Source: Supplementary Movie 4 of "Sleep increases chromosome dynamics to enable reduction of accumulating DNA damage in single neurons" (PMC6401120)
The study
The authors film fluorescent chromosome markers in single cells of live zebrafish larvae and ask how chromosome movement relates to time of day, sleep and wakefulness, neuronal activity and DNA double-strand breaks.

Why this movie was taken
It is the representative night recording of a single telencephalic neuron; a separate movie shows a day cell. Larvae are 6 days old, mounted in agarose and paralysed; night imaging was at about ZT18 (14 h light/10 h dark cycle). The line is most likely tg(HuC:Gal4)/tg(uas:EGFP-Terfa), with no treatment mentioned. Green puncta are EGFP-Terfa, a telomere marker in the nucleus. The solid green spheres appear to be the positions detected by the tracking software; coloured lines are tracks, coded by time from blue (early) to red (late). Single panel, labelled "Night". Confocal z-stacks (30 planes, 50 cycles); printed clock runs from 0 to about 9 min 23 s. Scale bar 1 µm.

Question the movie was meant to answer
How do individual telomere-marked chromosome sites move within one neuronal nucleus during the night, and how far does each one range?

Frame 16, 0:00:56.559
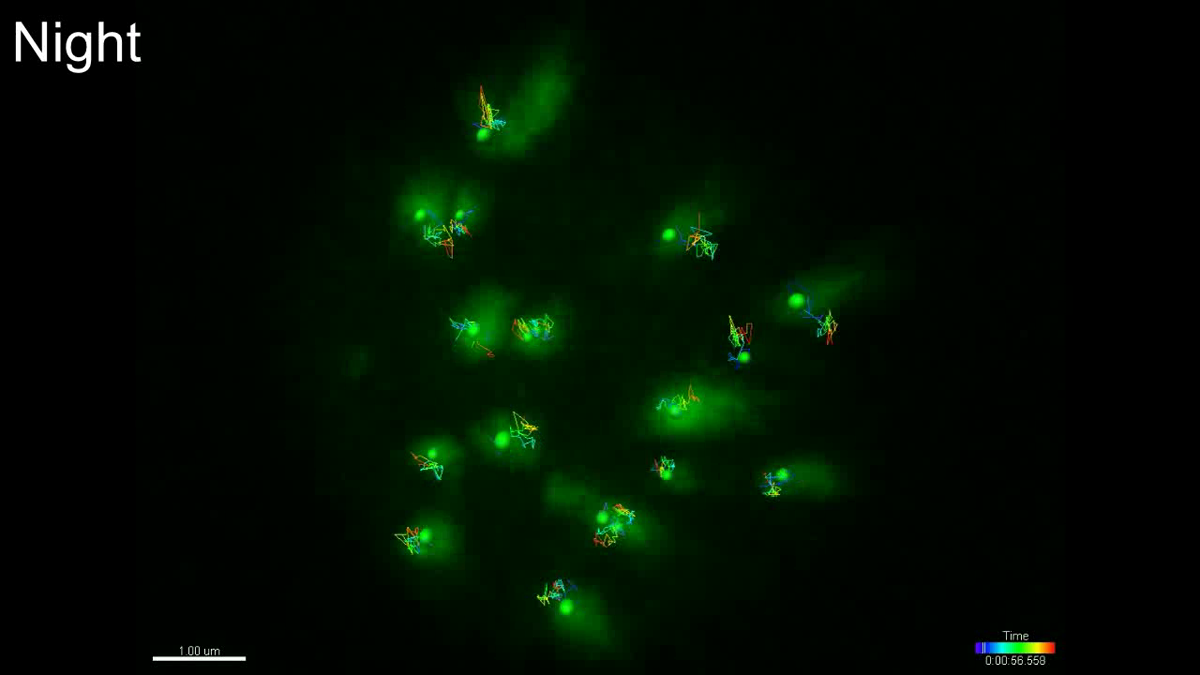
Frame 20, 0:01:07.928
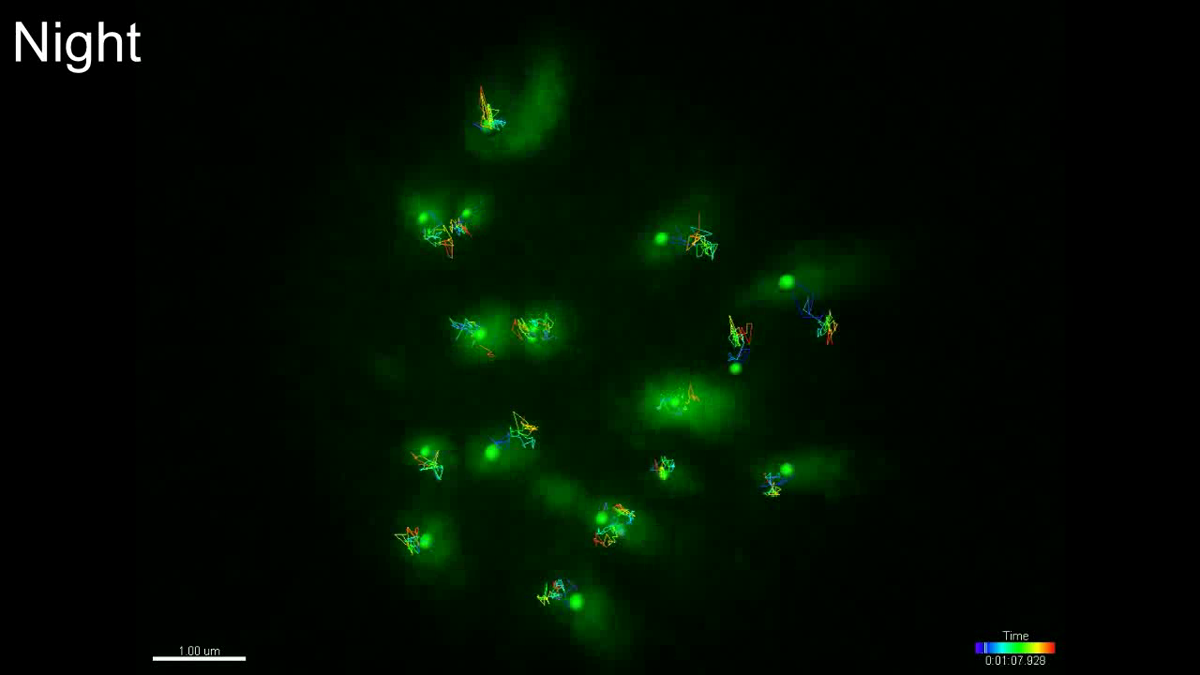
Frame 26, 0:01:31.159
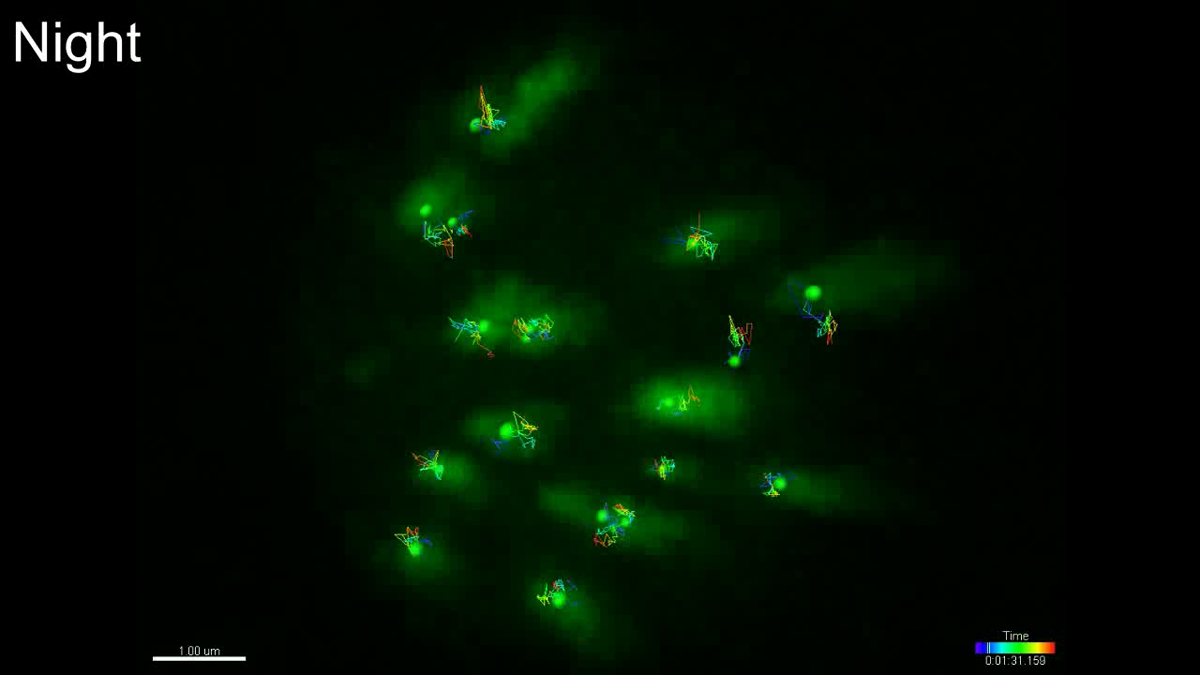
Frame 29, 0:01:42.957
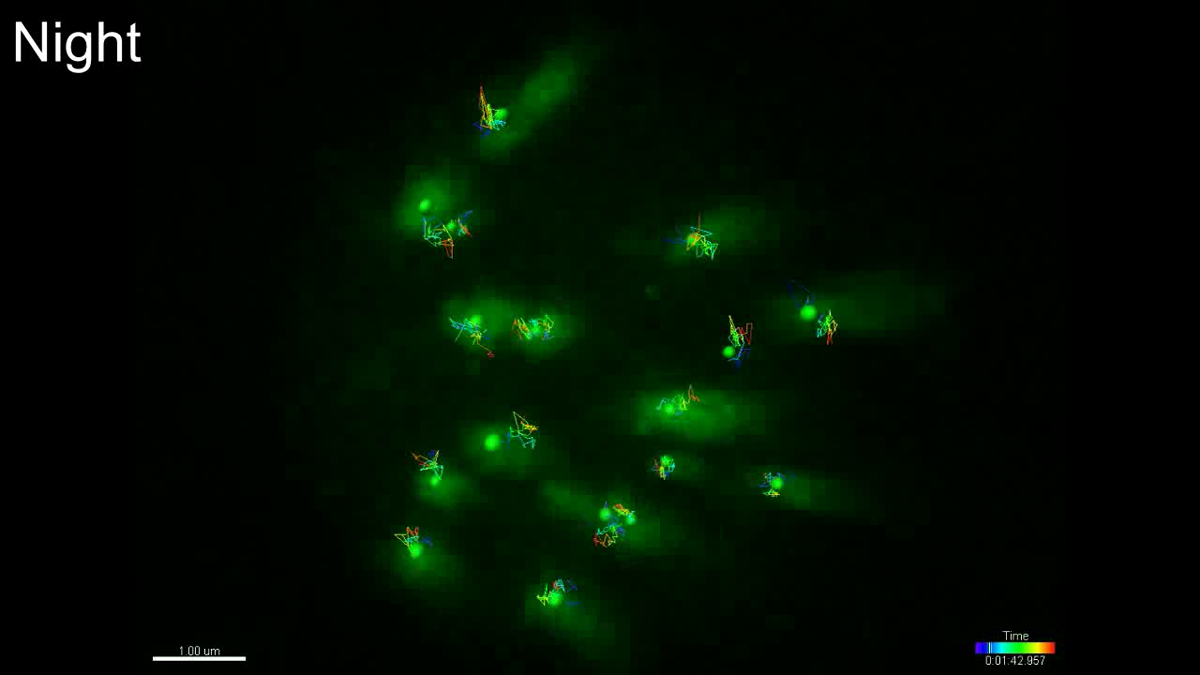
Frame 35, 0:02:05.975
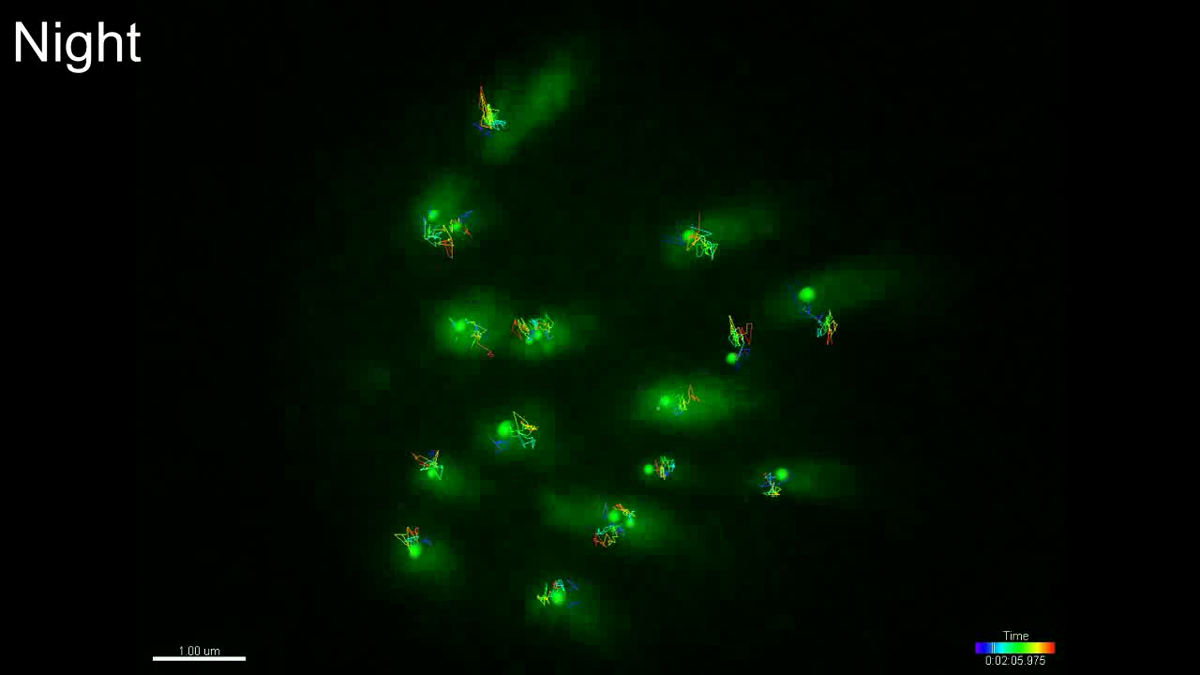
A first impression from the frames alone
Haze turns from round to streaked and its shared axis swings, suggesting the nucleus tilted in three dimensions while the tracks were held in a co-moving frame. Seen: haze around the sites is nearly round at the start and lengthens from about 0:45. By 1:31 it is a fan of streaks spreading toward the far-right side. Between about 2:40 and 3:30 the fan swings toward the topmost side, then holds that direction. Marker positions do not turn with it. The streaks spread as if from a common vanishing point. The topmost tracked focus and its untracked neighbour merge into one streak near 0:56-2:17, then separate into two parallel streaks. Established: confocal blur is longest along the optical axis. Inference: the streaks may show the optical axis projected into a rotated, perspective-rendered volume, so they act as a built-in orientation gauge. They would then record a real tilt of the nucleus or tissue in two phases, about different axes. This matters biologically because nuclear rotation in a neuron in a live larva would be notable in itself. It also matters because imperfect correction of tilt, with poor depth resolution, could add apparent telomere motion. My notes report a steadier haze axis in the day cell, so the day-night contrast could be partly affected.

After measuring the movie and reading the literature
One night neuron's nucleus tipped over during filming
In the one night neuron shown, but not in the one day neuron, the direction of the blur around the telomeres swings by roughly 45-50 degrees in nine minutes, most likely because the nucleus itself tipped relative to the microscope and the displayed tracks had already been corrected for it.

The decisive tests could not be run: raw stacks, telomere depths and neighbouring nuclei are not in the movie. What follows is one night cell against one day cell.

A confocal microscope blurs each point along its viewing direction, so in a 3D rendering the blur is a compass needle fixed to the microscope. In this movie the needle swings while the telomere tracks do not.

I fitted the haze at 15 sites in all 50 time points, asking every streak to point to one vanishing point. It fits well (R2 0.83-0.92), and freely fitted sites agree to a median 3 degrees against 22 when times are shuffled; single misfits are large when haze is round or crowded. With an assumed viewing angle, tilt is about 20 degrees by 1:31, 33 by 3:26, 45 by 6:30 and 49-60 near the end, uncertain by several degrees. Streak length gives a second scale and slightly larger tilts. The two phases are real, but tilt starts before 0:45 and grows after 3:30. The day cell stays within 4 degrees over the 60% fitted.

Sites keep their layout, within search limits of about 0.4 micrometre, and empty patches grow at one edge of the night volume only. Background smoothing proved unspecific. My inference is that the display co-rotates with the telomeres and that the specimen truly turned: a false turn would scatter telomeres at different depths by micrometres. Staying in a window 17 micrometres wide and 9 deep favours a pivot near the cell, so nucleus or cell over brain, but this is not shown. Movie 1 does not settle it: one unmarked nucleus may turn, but the tracking is weak and one poorly tracked neighbour reads almost as much.

The paper says significantly rotating nuclei were excluded and the rest corrected by a cited method. The group's earlier paper, probably that citation, corrects only in-plane rotation. This representative cell, apparently also Fig. 1s, tilted strongly out of plane; either it passed the exclusion rule or a 3D correction was made that I did not find described. Figs 1, 2 and 5 and Supplementary Fig. 1 show no rotation; Figs 3, 4, 6 and later supplementary figures were not opened.

I found no sign that the roll inflates night mobility: steps are no larger when the axis swings (r = 0.02), and the other test was not specific. One cell per condition says nothing about sleep. Nuclear rotation is a known behaviour, so this is a likely new case of a known kind. The check is to fit 3D rotation of every nucleus in the raw stacks, day and night, including excluded cells.

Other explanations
1. View turned by hand: 0.02. Markers and tracks would turn with the haze; they do not.
2. False rotation introduced by correction of a still nucleus: 0.06. It should displace the constellation by micrometres, which is not seen; but no raw data exclude it directly.
3. Changing optical aberration: 0.04. It would need about 45 deg of blur tilt; the fan over a few um is a perspective signature, also present in the day cell.
4. Sideways motion during each z-scan: 0.03. Long streaks held for 6 min would need sustained drift of order 10 um/min (inference from 242 ms per plane).
5. Tilt of brain or local tissue, not the nucleus: about 0.2, part of the real-rotation total. Against: the window-size argument. For: neighbours are not shown.
6. Bleaching or focus loss: would not give a common swinging axis.

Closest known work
Nearest opened: PMC4560783 (Bronshtein 2015, opened by passages). Same group's telomere tracking; it corrects rotation in the imaging plane and states that no out-of-plane rotation is seen in its adherent cells. Probably the source's ref. 38, but the reference entry was not read. Left as new: one out-of-plane case, in a neuron in a live larva.
PMC6401120 (source, opened by passages): acknowledges, excludes and corrects nuclear rotation; not quantified in what I read.
PMC4263375 (search abstract only): telomere movement and nuclear rotation in live mouse spermatocytes; same kind of motion, different cell and stage.
From memory, untested: nuclear rotation in cultured neurons and fibroblasts. Ten keyword searches found no paper on nuclear rotation in zebrafish neurons; that is weak evidence of absence.

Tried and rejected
Against or not supporting:
- Effect on mobility not shown. Step size versus axis step r = 0.02 at night, 0.23 for the day cell against the same unrelated axis. Site position versus axis R2 0.20 (shift maximum 0.16) at night, but the day cell against that unrelated axis also exceeds its null (0.30 vs 0.21), so the test is not specific.
- Background smoothing as a sign of reslicing is dropped: at night fine noise falls gradually (1.07 to about 0.7) along with brightness (7.5 to 4.5), and in the day cell it does not fall (0.51 to 0.61). The top-left corner did not go to zero either.
- Movie 1: the unmarked nucleus turned 13 deg in-plane at lag 30 (13 tracks, 4 windows), the three neighbours with enough tracks there besides one of 8 tracks under 2 deg; but top-right reached -4.9 deg at lag 20 from 5 tracks in one window, against 5.4 deg for the unmarked one at that lag, and had no lag-30 value. Residuals 7.9 vs 4.3-7.1 px do not separate them, and a first tracker gave inconsistent angles. Independent nuclear rotation is not established.
- Roll about the viewing axis cannot be read from streaks.

